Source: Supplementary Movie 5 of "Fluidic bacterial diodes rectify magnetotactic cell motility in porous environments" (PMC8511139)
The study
The authors use microfluidic channels and simulations to ask how swimming bacteria that are steered by a magnetic field move through porous spaces when fluid flows against them. The bacterium is Magnetococcus marinus MC-1, whose internal magnetic particles align the cell with an applied field.

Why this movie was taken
It extends work in simple corrugated channels to a disordered, three-dimensional medium. Transparent agarose hydrogel beads (10-25 µm radius) are randomly packed in a channel 75 µm high and 1000 µm wide. A 1.75 mT field directs cells upstream against an imposed flow. This is a close view of one pore: the large round outlines are beads, three in plane with another out of plane. Cells are unlabelled; the methods give phase-contrast video microscopy, so grey levels are optical contrast, not a marker. Single panel. No clock is shown, and real frame timing is not stated for the movie; many frames are repeats. The white bar is unlabelled; the matching figure panel has a 10 µm bar. The flow and field directions are not marked in the frame.

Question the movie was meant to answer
How does a cell move in the space between beads when its magnetically directed swimming is opposed by flow?

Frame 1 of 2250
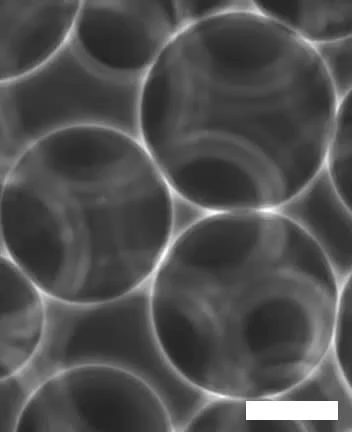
The system is a swimming bacterium in a miniature sediment. *Magnetococcus marinus* MC-1 is a roughly spherical cell, known from other work to be 1-2 µm wide and driven by two flagellar bundles that can push it at over 100 µm/s. Its chain of membrane-bound magnetite crystals, the magnetosomes, acts as a compass needle. The field turns the cell passively but does not pull it along; the flagella supply the thrust. In the wild this narrows the search for low-oxygen layers to one axis.

Here the field points the cell upstream, so its swimming opposes the flow. Shear, strongest near bead surfaces, also tends to rotate the cell away from its magnetic heading. The experiment asks how these influences, together with collisions with curved walls, shape its path through a pore.

At present no cell lies in focus in the three-sided gap where three beads nearly touch, but a faint, blurred mark just inside the rim of one bead, beside the gap's narrow corner, is probably a cell above or below this plane. If the bar is 10 µm, the gap is only about 4 µm across, a few cell widths, and its corners taper to less than a cell can enter. The blurred outline of another bead crosses behind or in front, so the exits probably also lie above or below this plane. A still frame cannot show the flow.

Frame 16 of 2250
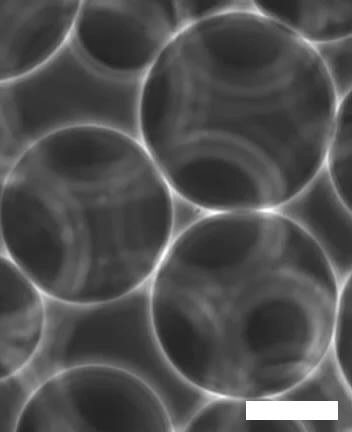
A single cell has entered the pore, apparently by following the curved surface of one of the three beads from outside the focal plane. It first appears as a faint, defocused ring overlapping that bead just inside its rim. It then reaches the rim and finally shows as a compact, dark body in the gap, near the narrow corner between two beads. This sharpening as it approaches supports the earlier suspicion that the pore opens above or below this plane, since the cell did not squeeze through a corner. The agarose is probably too dense to enter, so the cell must have passed over or under the bead, seen through its transparent gel.

A swimmer whose magnetic heading points into a convex wall would probably slide along it until the surface curves away, and this path fits that. The flow could also have carried the cell in: so short a track, with no flow direction or real timing, cannot separate thrust from drift.

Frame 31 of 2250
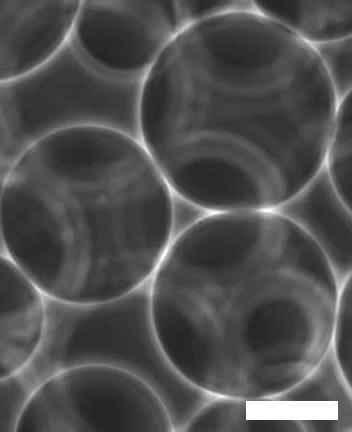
The cell crosses the narrow part of the pore from one bead to its neighbour, then goes out of focus at that second bead's rim. It starts near the bead it arrived along, shifts across the gap as a sharp dark body, sits close to the facing surface, and by the end is only a faint mark there. Its sideways travel is only about 1 µm if the bar is 10 µm, and it gets no deeper into the tapering corner, probably because the corner is too tight for its body.

The fading suggests that the cell is starting to ride over or under the second bead, the mirror image of how it came in; it does not show that the cell has left the pore. A magnetically held heading that keeps pressing the cell against curved walls could give this transfer from bead to bead. Local flow could also have carried it across, and this one transit does not show whether it gained ground upstream.

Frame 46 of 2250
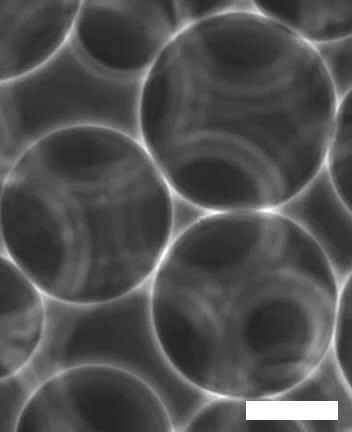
The cell stays at the second bead and does not leave the pore. Through this interval it sits on or just inside that bead's rim, beside the narrow corner, mostly as a faint blurred mark that is hard to see against the bright edge of the gel. Late on it briefly sharpens into a dark spot with a bright edge, which breaks the smooth rim as a small kink less than 1 µm across if the bar is 10 µm. Its position changes by well under 1 µm, so this is one cell held at a wall and drifting in and out of focus.

A cell whose heading is held by the field and points partly into the gel would press against it and be stopped or slowed there, where flow is also slower. Steric contact alone, or a local balance of thrust and flow, could hold it equally well. The beads themselves do not shift, so the packing acts as a fixed obstacle.

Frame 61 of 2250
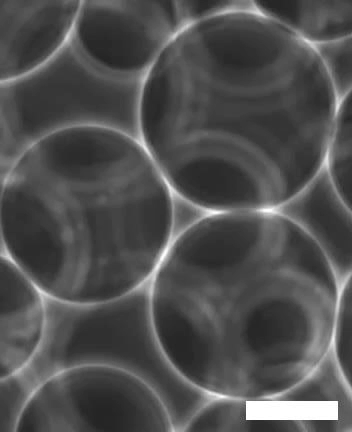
The cell slides along the second bead, moving slightly inside its outline and about 0.5 µm toward the narrow corner if the bar is 10 µm. The sharp kink at the rim softens into a faint bright patch just inside the bead's outline. The gap looks empty, but the cell remains beside it, out of focus.

Near a sphere's widest point, movement along the surface is mostly along the viewing axis. For a bead about 10 µm in radius, a cell displaced by less than a micrometre inside the outline could already be a few micrometres above or below it, which fits the defocusing.

A heading held partly into the wall could keep the cell on this curved path, although flow through the out-of-plane opening could carry it the same way. So far it has moved from one bead to the next and stayed there; whether that is upstream progress remains undetermined.

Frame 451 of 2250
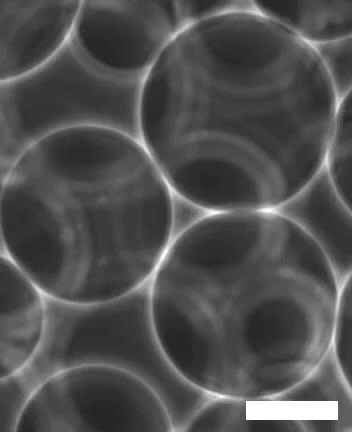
The cell is held in the pore and shuttles between the two flanking beads, in both directions. From the second bead it returns across the gap to the first, where it shows as a ring with a dark centre about 1 µm inside the outline. It crosses to the second bead, comes back more slowly with partial turns in mid-gap, and visits the first bead once more. It then hovers as a dark body in the gap for some 80 frames before blurring toward the second bead. It can be followed with only brief faint spells, so one retained cell is the simplest reading.

Each disappearance was therefore a short detour over or under a bead. Such retention could arise if magnetic torque keeps restoring an upstream heading while shear turns the cell away, so that it advances, is swept back and tries again. Trips of about 3 µm from wall to wall are too large for a wedged body merely wobbling, but the path has no consistent sense of turning yet.

On a 10 µm bar the dark core is only about 0.5 µm wide, but with its bright phase halo the mark spans about 1.3 µm, which is reasonable for MC-1.

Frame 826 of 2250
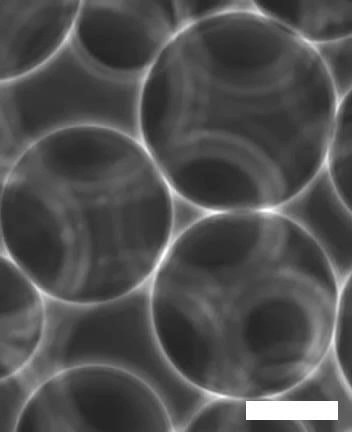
The cell goes on crossing from bead to bead, and it comes back through the gap in focus as well as going out. It leaves the second bead for the first, hovers for a long time in mid-gap, touches the second bead again, and returns to the first as a sharp dark body. Near the end it appears as a defocused ring inside the first bead's outline, sharpens in the gap, and reaches the second bead, where it becomes a bright spot just inside the outline. The full span is about 3 µm on a 10 µm bar, too large for a cell wedged in the corner and wobbling.

The two directions do not overlap exactly. Return trips toward the first bead run about 0.3 µm closer to the narrow corner than trips toward the second, so the projected path tends to circulate in one sense. This fits a cell whose upstream heading is restored by magnetic torque, rotated by shear and swept back by flow, giving hovering instead of net advance. The long pauses show that the orbit is not regular. Flow is unseen, so which leg is upstream is unknown.

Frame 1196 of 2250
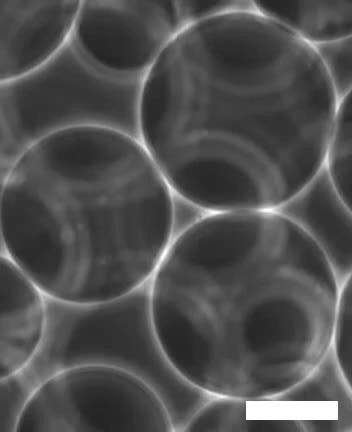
The cell is still working the same pore hundreds of frames later, so its behaviour looks like sustained retention with no lasting advance. It crosses from the second bead to the first, goes straight back, then lingers near the narrow corner before reaching the first bead again. Another crossing takes it to the second bead, where it is a blurred bright mark just inside the outline. It then re-enters the gap as a dark body and hovers near that side at the end.

Both directions are seen in the gap itself. Trips toward the first bead again run about 0.4 µm nearer the narrow corner than those toward the second, so the sense of turning is the same as before. That argues for a loop, in which the magnetosome chain keeps restoring the upstream heading while shear turns the cell and flow carries it back, and against random rattling. Steric guidance by the two curved walls could help set the route. The packing has not shifted, so moving beads do not explain the cell's persistence here.

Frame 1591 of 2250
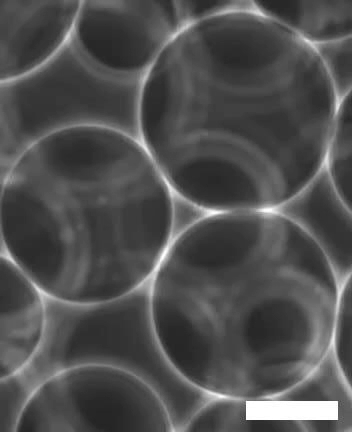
The cell is still cycling within the same pore and has not moved to a neighbouring one, so swimming thrust and flow appear to stay roughly balanced there. Early in this interval it makes its deepest excursion over the first bead, about 1.2 µm inside the outline on a 10 µm bar, and is hard to see for a short time. Several crossings each way follow. It then lingers at the first bead's rim, drops through the gap to the second bead, and returns across the gap as a sharp dark body. It rides over the first bead once more as a blurred bright mark and is back at that bead's rim at the end.

The cell therefore visits both walls repeatedly, and each time it fades inside an outline it comes back to the rim it left. This favours recirculation: slow flow near a wall could let the cell advance, and faster flow in mid-gap could turn it and sweep it back before magnetic torque restores its heading. The excursions vary in size and duration, so the balance is unsteady. The flow is unseen, so these roles of wall and mid-gap remain a guess.

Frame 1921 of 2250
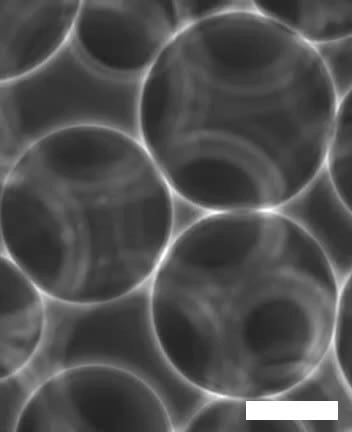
The cell remains in the same pore and keeps crossing it both ways, so neither thrust nor flow has won lasting ground. Early in the interval it returns from the second bead to the first as a bright spot with no dark core, passing close to the narrow corner, which probably means that it crossed at a different depth. Later it crosses slowly to the second bead and stays there, half hidden, for some 40 frames. It then returns in focus to the first bead, crosses back, fades inside the second bead's outline, and is moving back toward the gap as the interval ends.

Return legs can thus run in focus or out of it, so the path uses the depth of the pore and does not repeat exactly. The sense of turning is on average the same as before, which fits a loop in which shear turns the cell and magnetic torque restores its heading better than random rattling in a trap. No second cell is needed to explain the marks. Without a clock, the cycles cannot be converted into a residence time.

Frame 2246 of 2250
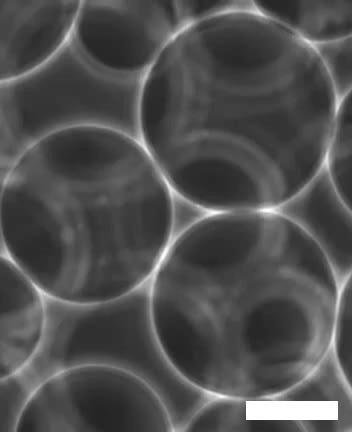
The cell ends the movie still held in this pore, with no visible net gain or loss of ground. After another visit to each bead it makes its deepest excursion toward the narrow corner, about 2 µm beyond its usual position on a 10 µm bar. There it is a bright spot without a dark core, so it probably passed above or below the tight part of the slit. It comes back to mid-gap, returns to the first bead, crosses to the second and stays there out of focus. In the last frames it sharpens in the gap and crosses back to the first bead, leaving only a faint kink at that rim.

Reaching so far into the corner and coming out again argues against a cell simply stuck there. Magnetic torque restoring the upstream heading, shear turning the cell and flow carrying it back would give such repeated looping. This supports hovering within a pore as the outcome of opposed swimming and flow. The cell's depth, its real speed and the roles of flow and field in each leg remain unproven.

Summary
*M. marinus* MC-1 swims by flagella while its magnetosome chain holds it to the field. It should therefore push upstream, while shear turns it, flow carries it back, and the beads limit its path. At frame 1 a faint mark already overlaps one bead beside the gap. By frame 16 the cell is a dark body in the gap; by frame 31 it has crossed to the facing bead, where it stays, mostly out of focus, beyond frame 61. It then shuttles between the two beads to the end, with about a dozen full crossings in each direction and some partial ones. It spends roughly 70% of frames in the gap and the rest at or over one bead or the other. The packing never shifts.

The cell can be followed almost throughout, with only short faint spells. No second cell appears consistently and no stretch of path repeats exactly, so one retained cell is much the simplest account, although a swap during a faint spell cannot be excluded.

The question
The movie answers the question in good part. A cell opposed by flow stays in one space between beads, moving from wall to wall and in and out of focus over about 3 µm (on a 10 µm bar), with no net advance. Seen in projection, it tends to circulate: it goes from the first bead to the second nearer mid-gap and returns nearer the narrow corner. This sense of turning holds on average and is clear from about frame 450, but not in every cycle. Retention by competing thrust, flow, shear and magnetic torque fits this well.

The mechanism itself is not shown. Flow and field directions are unmarked, depth is unresolved, and this movie has no control without flow or field. Steric guidance by the walls could shape a similar path. Real speed and residence time cannot be obtained.

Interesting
First, the loop is irregular. Some excursions pass well beyond a rim, as near frames 109, 1221 and 2009, while at other times the cell hovers in mid-gap, as around frames 365-441. This could reflect changes in thrust, wobble or noise around an unstable orbit. Free MC-1 cells also swim on a helix about 1.7 µm across (PMC7010408), so a stalled cell might partly trace its own helix. I am sure of the irregularity but not of its cause. High-speed tracking at several flow rates would test it.

Second, the cell seems to travel over or under beads, so retention probably uses the pore's depth. It turns from a dark core with a halo into a coreless bright spot during some crossings (near 1620-1635 and 2000-2010). I am moderately sure, because light bending in the beads could also change its look. Holographic or multi-plane tracking could reconstruct the path.

Third, the cell works beside one narrow corner. In obstacle channels without flow, another magnetotactic species is trapped in corners by strong fields and escapes by swimming briefly against the field (PMC12045620). The related magnetococcus MO-1 backs away from obstacles (PMC7175107). Here slow flow could shelter the cell, its heading could press it there, or it could reverse on contact. My confidence is low, with one pore. Useful tests would be rotating the field, stopping the flow, comparing non-motile cells, and mapping flow with tracer beads.

